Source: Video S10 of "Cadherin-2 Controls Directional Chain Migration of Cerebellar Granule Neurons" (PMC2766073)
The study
The authors use confocal time-lapse imaging in living, anaesthetised zebrafish embryos to ask what the adhesion molecule Cadherin-2 does in cerebellar granule cells.

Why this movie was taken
It tests interference with Cadherin-2 in individual cells within an otherwise normal cerebellum. Embryos are gata1:GFP transgenics, in which granule cells are green; strong GFP begins shortly before they become post-mitotic. An injected heat-shock plasmid makes scattered cells express Cdh2ΔN-mCherry (red), a dominant-negative Cadherin-2 variant; the title card calls the expressing cells cerebellar granule progenitors. Heat shock is given as 55 hpf (50 hpf in the methods). A title card opens the movie, then a single panel shows one cerebellar half (cb), dorsal view, maximum intensity projection, red and green overlaid. Solid line: upper rhombic lip (URL), where granule cells arise. Dotted line: midbrain-hindbrain boundary (MHB). The printed clock is in hours post fertilisation and reads 68 hpf at the end; frame interval and scale are not stated.

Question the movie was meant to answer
How do the red cells behave over time, in position and shape, compared with neighbouring green cells?

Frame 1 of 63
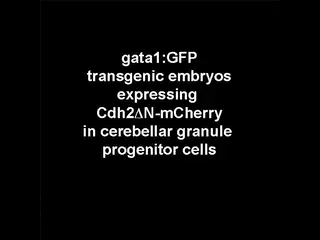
Granule cells, the small excitatory neurons of the cerebellum, arise in the zebrafish hindbrain from progenitors in the upper rhombic lip, a germinal strip along the edge of the cerebellar plate. From other work, these cells leave the lip and move toward the midbrain-hindbrain boundary, then gather into dense clusters and extend axons as they differentiate. Migrating cells must grip their neighbours yet keep releasing them. Cadherin-2 is a good candidate for that grip: its extracellular domains bind Cadherin-2 on adjacent cells, while its tail couples through catenins to actin, so contact can transmit traction and perhaps direction. N-terminally truncated cadherins generally lack the adhesive ectodomain but keep the tail, and probably act by competing for catenins and displacing the native protein.

Here gata1:GFP reports granule cells, switching on strongly just before they stop dividing, and mCherry marks scattered cells carrying Cdh2ΔN. Because the surrounding tissue should be normal, a defect confined to mCherry cells would point to a requirement within the cell, whether for movement, polarity, shape or cohesion; heat-shock stress or overexpression could also contribute.

This opening frame is a title card naming the reporter and construct. It shows no cells, so their starting positions and shapes remain unknown.

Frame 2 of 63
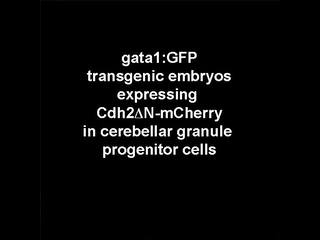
No granule cells are in view yet: the title card is unchanged, so no biological time has been shown and nothing about how Cdh2ΔN cells move or hold their shape can be judged.

The card's wording does sharpen one point. It places Cdh2ΔN-mCherry in granule progenitors, whereas strong gata1:GFP comes on only shortly before cells leave the cycle. A cell could therefore carry the truncated cadherin before it shows much GFP, and an mCherry cell without obvious GFP need not belong to another lineage; it may simply be younger. Conversely, the heat-shock promoter is not specific to granule cells, so mCherry alone would not prove granule identity. Position at the upper rhombic lip, and later GFP, would be the better guides once the tissue appears.

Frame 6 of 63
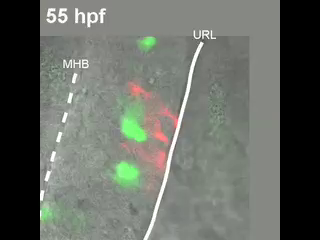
At the start of recording, 55 hpf, the Cdh2ΔN cells form a young population close to the upper rhombic lip: several mCherry cells lie against or near it, stretched into thin processes roughly along the lip-to-MHB axis. The strongly GFP-positive granule cells sit farther along that path, rounded and packed into compact groups. One mCherry profile already lies about as far out as they do; it could be a separate cell or the far end of a long cell anchored near the lip.

The mCherry cells show little obvious GFP, consistent with progenitors that have not yet reached strong gata1 expression. Their elongated form may be a neuroepithelial shape or early migratory polarity. It is not yet evidence of a defect, because a membrane-targeted cadherin fusion outlines fine processes that GFP, filling the cell body, may show poorly. Their lag behind the GFP cells could likewise reflect age.

Folding and maturation of mCherry take time, so signal this clear at 55 hpf fits heat shock at 50 hpf better. Movement cannot be judged from one time point.

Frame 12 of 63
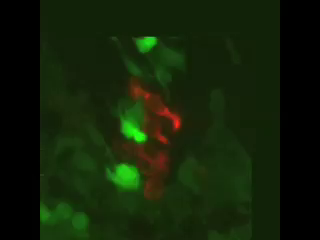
The cells have not moved because little or no biological time has passed: the opening image was simply held, and now its transmitted-light overlay drops away. The mCherry group still hugs the upper rhombic lip, and the bright granule cells keep their places farther toward the MHB. The newly visible cells therefore reflect contrast, not new gene expression.

The GFP population now looks graded. Beside the bright clusters lie dimmer, spindle-shaped cells with thin processes, some of them closer to the lip. These could be younger granule cells whose gata1 reporter is still accumulating, though dim GFP could also come from deeper cells. The bright cell nearest the lower mCherry cells has a short pointed protrusion on its MHB side, a possible leading process.

Elongation is thus not peculiar to Cdh2ΔN cells, and GFP can reveal it. The outlying mCherry profile seems joined by a thin neck to a spindle near the lip, so it is probably the front of one long bipolar cell. Not all mCherry cells are slender, since one faint cell near the lip is broad and blocky. Shape alone shows no Cdh2ΔN defect yet; the test is whether these cells later advance and stay polarised.

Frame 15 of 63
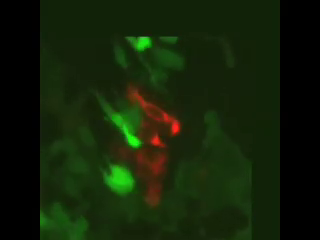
A granule cell with strong GFP is now polarising and reaching toward the MHB. The compact pair of lobes beside the mCherry group gradually lengthens: a process extends on the MHB side and the forward lobe advances, while the rear lobe only drifts with the tissue, joined by a thin neck. This could be one cell pushing its soma into a leading process, with actomyosin contraction squeezing the cytoplasm forward, or two overlapping cells parting as one departs. The larger cluster nearby keeps short spikes on its MHB side without breaking up.

The upper Cdh2ΔN cell is bipolar on the same axis, so it has not lost its elongation, yet its soma makes no clear headway beyond the shared drift. Its mCherry now traces a dark-centred spindle, as expected of a membrane protein excluded from the cytoplasm and nucleus. The smaller mCherry profile becomes more triangular without advancing. The interval is short, so slower progress could still reflect age.

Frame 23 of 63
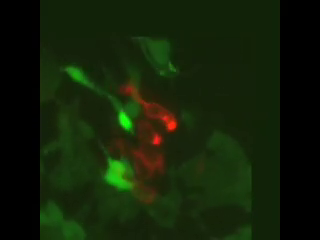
A granule cell with strong GFP has set off toward the MHB, moving its soma three to four cell lengths in two main surges. It stretches a thin leading process first, then the spindle-shaped soma surges along it, each time within a single frame (about 17 minutes if frames are evenly spaced), with near-pauses between. This fits nucleokinesis: the leading tip grips neighbours and actomyosin probably brings the nucleus forward.

The gap that opens behind it settles my earlier question: the two lobes were separate cells, not one soma squeezing through a neck. The cell left behind stays a bent spindle through the first surge and shortens to a compact soma only around the second. A dimmer stretch ahead of it now meets or overlaps the first cell's tail, so they may be following each other in contact, though a projection cannot prove touch.

The nearby Cdh2ΔN cell makes no comparable advance. Its soma stays close to its starting place, still elongated, but its forward end bends sideways and its rear stays bright with mCherry. It can hold a process yet not translocate, suggesting impaired traction or guidance, although youth remains possible.

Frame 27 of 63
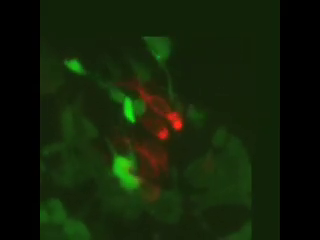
Granule cells seem to be leaving as a loose file, not simply a pair. A dimmer spindle separates from the front of the second GFP-bright cell and slides ahead of it, then that bright cell elongates and closes up behind. My earlier note left the dim stretch unassigned; its sharp brightness step and cell-like shape make a third, probably younger, cell likely. The first migrant has shortened and its tail thins, with a smaller advance than before, as expected when the rear is pulled in between steps.

Nearer the lip, another granule cell does something different: it keeps its soma in place and sends a thin process along the lip, probably a young axon, which now ends beside the upper Cdh2ΔN cell.

The Cdh2ΔN cells mainly share the tissue drift. In the upper one, the swollen forward tip collapses into fine sideways strands without the soma following, so protrusion continues but probably without stable traction. It and its neighbour keep mCherry concentrated at the lip-facing end. That could be retained rear membrane or internal stores of the fusion; it does not reveal where native Cadherin-2 lies.

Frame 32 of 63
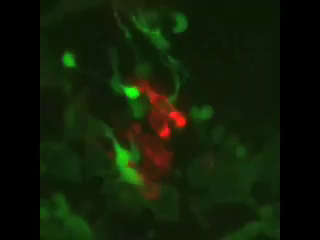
The granule cells keep advancing in steps. The second strongly GFP-positive cell shifts toward the MHB early in the interval and then nearly pauses, shortening from a spindle to a compact soma. The dim spindle ahead of it holds its place and puts out its own long process, while a round dim cell beside the upper Cdh2ΔN cell also stays. The first migrant also rounds up and barely moves. The larger cluster, so far only spiked, now draws its spikes into a thick leading process and tapers behind it, probably as actin and microtubules stabilise one direction, though its somata have barely moved.

A second, thicker GFP-positive process, tipped for a moment by a swelling like a growth cone, joins the first along the lip and reaches the Cdh2ΔN cells, so axons are probably growing through this territory.

The upper Cdh2ΔN cell withdraws its forward strands, becomes blunt, then appears pointed again in the last frame, all without its soma or mCherry-rich rear moving off. Repeated extension and retraction favours failure to convert protrusion into traction over inability to protrude. The lower mCherry cells look broader and less clearly oriented, but also stay put.

The final frame has a wider field and apparently a brighter signal, so neither its extra cells nor its stronger mCherry shows arrival or new expression.

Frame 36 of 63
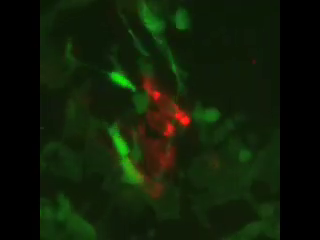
The second strongly GFP-positive granule cell makes another abrupt step toward the MHB: its compact soma becomes a spindle and surges forward, then nearly pauses while its tapered rear lags. A thin process links it to the first migrant, which stretches and abruptly dims, perhaps as it leaves the imaged depth. The bright soma slides over the place of the dim spindle I called a third cell, but that cell's own process still sticks out beside the bright soma, so it is probably only hidden. In the larger cluster, the front cell now fills its thick process and narrows away from the rear cell, which stays behind.

The GFP-positive fibre that had stopped at the upper Cdh2ΔN cell now runs on across the mCherry group, parallel to the lip. If it is an axon, its tip passes this patch of cells even though their own somata stall.

The upper Cdh2ΔN cell began with its tip beside the surging soma but does not follow, so proximity to a migrating neighbour is not enough to carry it along. Its mCherry gathers into a persistent spot at the base of the front process while the rear stays bright. Membrane or vesicles could be collecting there, but the soma does not advance, which again suggests polarity without effective traction.

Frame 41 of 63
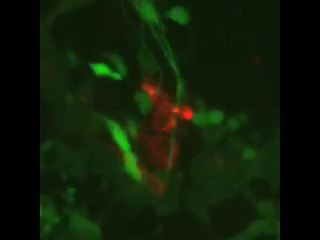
The second strongly GFP-positive granule cell completes another migration cycle. It first pulls in its tail and rounds up, then abruptly advances about one soma length along the line of its thin leading process and pauses again, trailing a new tail. This is as expected if the forward tip holds while the rear releases and actomyosin moves the nucleus. As it goes, the dim third cell comes clear behind it as a crescent, so the bright cell has overtaken it. The first migrant fades further, probably by leaving the imaged depth. In the larger cluster, the rear cell slims into a spindle aligned with the front one and carries an mCherry edge, but neither soma advances much. The dim cell beside them appears to jump about one soma length toward the MHB.

The upper Cdh2ΔN cell stays in place and becomes less polarised: its soma broadens, its front shortens, and its mCherry-rich rear narrows into two spots as it swings sideways. In its neighbour, mCherry spreads from a spot into a curved rim. Forces thus still reshape both cells without net travel. The GFP-positive fibre across them also thickens, probably as granule-cell axons join it; the projection cannot show contact.

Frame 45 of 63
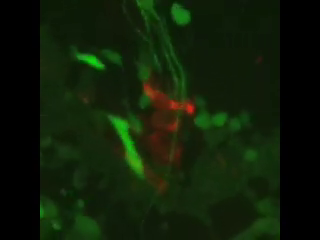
The second strongly GFP-positive granule cell runs through its migration cycle again: its tail pinches to a bead and is gone a frame later as the soma compacts and creeps ahead, then the soma stretches and slides forward again along the same axis. Rear release thus comes with the first advance and before the stretch, as expected if lingering adhesion behind holds the soma back. The dim cell beside it turns from a crescent into a parallel spindle, but the larger cluster gains no ground.

The upper Cdh2ΔN cell slims and stretches again between two mCherry-rich ends, so the lost polarity I described was transient. Both ends stay near their earlier positions, so it lengthens without shifting its soma. Its neighbour's bright rim shrinks to a short streak, again without travel.

GFP-positive fibres separate into more strands, and the longest now passes the lowest mCherry cell and continues along the lip. Its end lies farther on in successive frames, so this is probably axon growth, although small depth changes may add to it. In another recording of gata1:GFP embryos from this study, a granule-cell tract forms along the lip at this stage. The tissue around the stalled Cdh2ΔN cells thus still lets axons through.

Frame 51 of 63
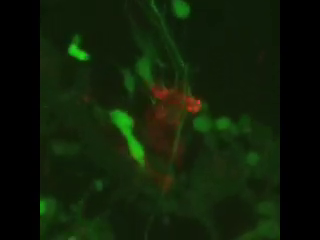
Dim GFP-positive granule cells now jump toward the MHB, so strong reporter signal is not a prerequisite for migrating. The dim companion of the bright migrant goes first: within one frame it disappears from behind, and a dim profile with a trailing tail lies ahead, about two soma lengths on, so it has probably overtaken. Later the dim cell at the front of the larger cluster rounds up, stretches into a spindle and, in the last step, a similar spindle lies more than a soma length closer to the MHB, past the Cdh2ΔN cells. A small round cell touching the upper Cdh2ΔN cell's front in projection also disappears from that spot, while the cell ahead looks longer and tailed; it may have joined it. The bright migrant compacts, bends and edges forward.

The upper Cdh2ΔN cell does the reverse: its front pulls back, mCherry condenses at both ends, and its soma stays put. Its neighbour slowly becomes GFP-positive inside, while the mCherry cell below hardly changes. This is probably reporter onset, marking the neighbour as a granule cell but also as younger than the migrants, so youth can still explain why it has not left. The larger cluster's cells round and narrow between them without separating. mCherry outlines this pair, most clearly the rear cell, so they cannot stand for normal cells that wait.

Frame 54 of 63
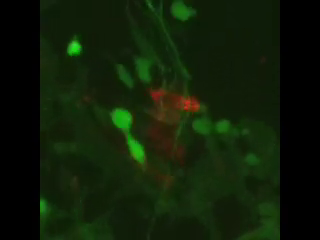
The leading strongly GFP-positive granule cell is in the rear-release phase of its cycle: over successive frames its lip-facing tail fades to a stub and vanishes, leaving a round soma at what was its front. The tail is drawn forward while the front holds, as expected if rear adhesions let go and actomyosin pulls the trailing cytoplasm in. The dim profile just ahead of it shrinks away as well. The two dim cells nearer the lip behave similarly at smaller scale. One slides slightly toward the MHB as a spindle, and the other withdraws the tail that overlapped the upper Cdh2ΔN cell and broadens in front. The larger cluster's front cell also rounds, its link to the rear cell thinning without breaking.

The upper Cdh2ΔN cell draws its mCherry-rich rear in a little while its front barely advances, so it shortens rather than travels. Contraction therefore seems to persist, and failed forward grip looks likelier than failed force generation. Its neighbour, the broad profile beneath it, keeps gaining GFP behind its mCherry, while a lower mCherry cell stays near background, so reporter onset is likelier than a general rise in signal. A Cdh2ΔN cell thus seems to be entering the granule programme in place. That fixes its identity, but a cell only now switching on gata1 was young until recently, so its earlier stillness need not be a defect.

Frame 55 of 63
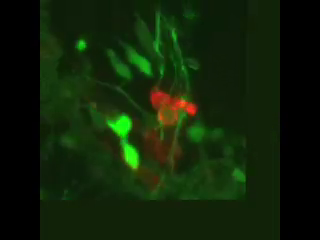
The Cdh2ΔN cells remain near the lip while their shapes change. The profile beneath the upper one is now a round cell with an mCherry rim around a GFP-containing interior, the pattern expected of one cell carrying a membrane fusion plus cytoplasmic GFP. That makes co-expression likelier than overlap and supports maturation without departure, although the brighter, repositioned acquisition also helps reveal it. The upper cell's front fills out into a broad lobe while its mCherry-rich rear narrows into beads, so its contents or membrane redistribute with no clear advance.

The two dim granule cells are both slender spindles now, the broader one having narrowed, and they lie somewhat farther from the Cdh2ΔN cells toward the MHB. In the larger cluster, the front cell sends out a new pointed process while its neck to the rear cell persists, so it repolarises before its soma moves.

The sharper GFP-positive fibres and the extra spindle ahead cannot be counted as growth or arrival across this imaging change.

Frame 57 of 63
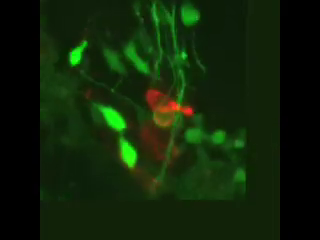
The leading GFP-positive granule cell resumes moving but on a new heading. Compact at first, it puts out a short tip, then its soma shifts roughly across its former path, leaving a stout process pointing back to where it sat. This is probably a turn near the MHB rather than a stall, with the soma repolarising toward a new cue, though a depth change could distort its apparent path.

In the larger cluster, the front cell does what its new process predicted: the rounded soma quickly becomes a spindle and edges forward, then pauses, still tethered to the rear cell. One dim spindle trails a fine process that meets a GFP-positive fibre at a persistent bead, perhaps a young axon.

The upper Cdh2ΔN cell keeps a broad front and a beaded rear joined by a narrowing neck, moving only with the tissue. The co-expressing cell stays round without an obvious leading process. GFP-positive cells brightening near the lip may be newly reporting or merely entering focus.

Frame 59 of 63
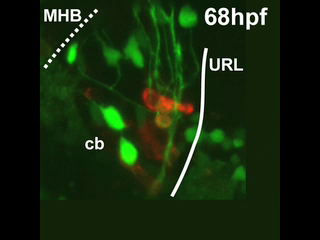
By 68 hpf the leading GFP-positive granule cell sits beside the MHB and has absorbed its stout process, becoming a small oval soma, so the turn ends in retraction with little further advance. The two dim granule cells broaden from spindles to angular shapes with several thin processes, one still joined to a GFP-positive fibre. They have probably paused to repolarise or are starting to differentiate.

The Cdh2ΔN cells remain near the lip. The upper one regains a clear mCherry rim around its front but makes no headway. The round co-expressing cell abruptly gives way to two smaller, stacked profiles. It may have divided, as a late progenitor still could, but the upper profile overlaps the upper cell's waist, and the pair is seen only at the very end, so overlap or constriction could look the same.

In the larger cluster, the front cell shortens and both cells stay put, while the link between them fades to near background, so they have probably almost separated without either moving off. mCherry still edges the rear cell and lies near the front cell's tip: an mCherry cell may overlap the pair, or its cells may carry Cdh2ΔN.

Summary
Granule cells leave the upper rhombic lip and travel toward the midbrain-hindbrain boundary (MHB). They probably grip neighbours through Cadherin-2 linked to actin, then release them behind. Recording ran from 55 to 68 hpf; intermediate times assume even frame spacing. At 55 hpf mCherry-positive cells clustered near the lip, while strongly GFP-positive cells already lay farther out. From about 56 to 65 hpf, GFP-positive cells moved in cycles: a thin process reached forward, the tail withdrew, and the soma jumped and paused. Two bright cells travelled this way. The first went about four soma lengths before fading from view; the second went more than five, turned near the MHB at about 67.5 hpf, and rounded beside it. Dimmer cells jumped too, some past the Cdh2ΔN cells by 66 hpf. Throughout, the upper Cdh2ΔN cell lengthened, shortened, and repeatedly extended and withdrew its front, yet its soma stayed near the lip. Its neighbour slowly gained GFP from about 64 hpf, also in place. Meanwhile GFP-positive fibres, probably axons, grew along the lip and across the mCherry cells from about 58 hpf.

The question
The movie answers partly. The clearly traceable Cdh2ΔN cells stay near the lip while GFP-positive neighbours advance (compare frames 15, 36, 51 and 59). They can elongate and protrude, but their polarity is unstable and their protrusions do not carry the soma forward. The final co-expressing cell is round, without an obvious leading process. This favours a requirement for Cadherin-2 within the cell, in traction or directional stability. However, one embryo and few cells are shown. Most red cells lack clear GFP, and the one that gains it does so late, so youth remains a serious alternative. This movie has no mCherry-only control. In the study's recording of a non-functional variant, mCherry cells largely keep pace with GFP neighbours for 5.4 hours, but they start away from the lip and so do not test departure. Some GFP-positive cells edged by mCherry, or overlapping it, moved modestly.

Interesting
1. The upper Cdh2ΔN cell holds mCherry at both ends, with a bright rear, and repeatedly shifts it (frames 36 to 59). In the study's high-magnification recording of a Cadherin-2 reporter, signal instead moves into the leading side and leaves the rear as the cell elongates. The fusion may gather at competing contacts or in vesicles. I am confident of the pattern, not its cause. Imaging Cdh2ΔN with full-length Cadherin-2, p120-catenin and endosome markers would separate these.

2. The two bright cells in the larger cluster stay linked by a neck for hours, advance little, and carry an mCherry edge from the middle of the movie, clearest on the rear cell (frames 36 to 59). The neck fades only at the end. They may carry low Cdh2ΔN and release each other poorly; overlap remains possible, so confidence is low. Single optical sections, dose measurements and laser cutting of the neck would test this.

3. A Cdh2ΔN cell seems to switch on gata1:GFP while still at the lip (frames 44 to 55), so blocked departure need not block entry into the granule programme. Confidence is moderate. By frame 59 it becomes two stacked profiles, perhaps a division, with low confidence. Nuclear and cell-cycle reporters with faster z-stacks would show whether it divides, and following it for several hours after GFP onset would separate youth from a migration defect.

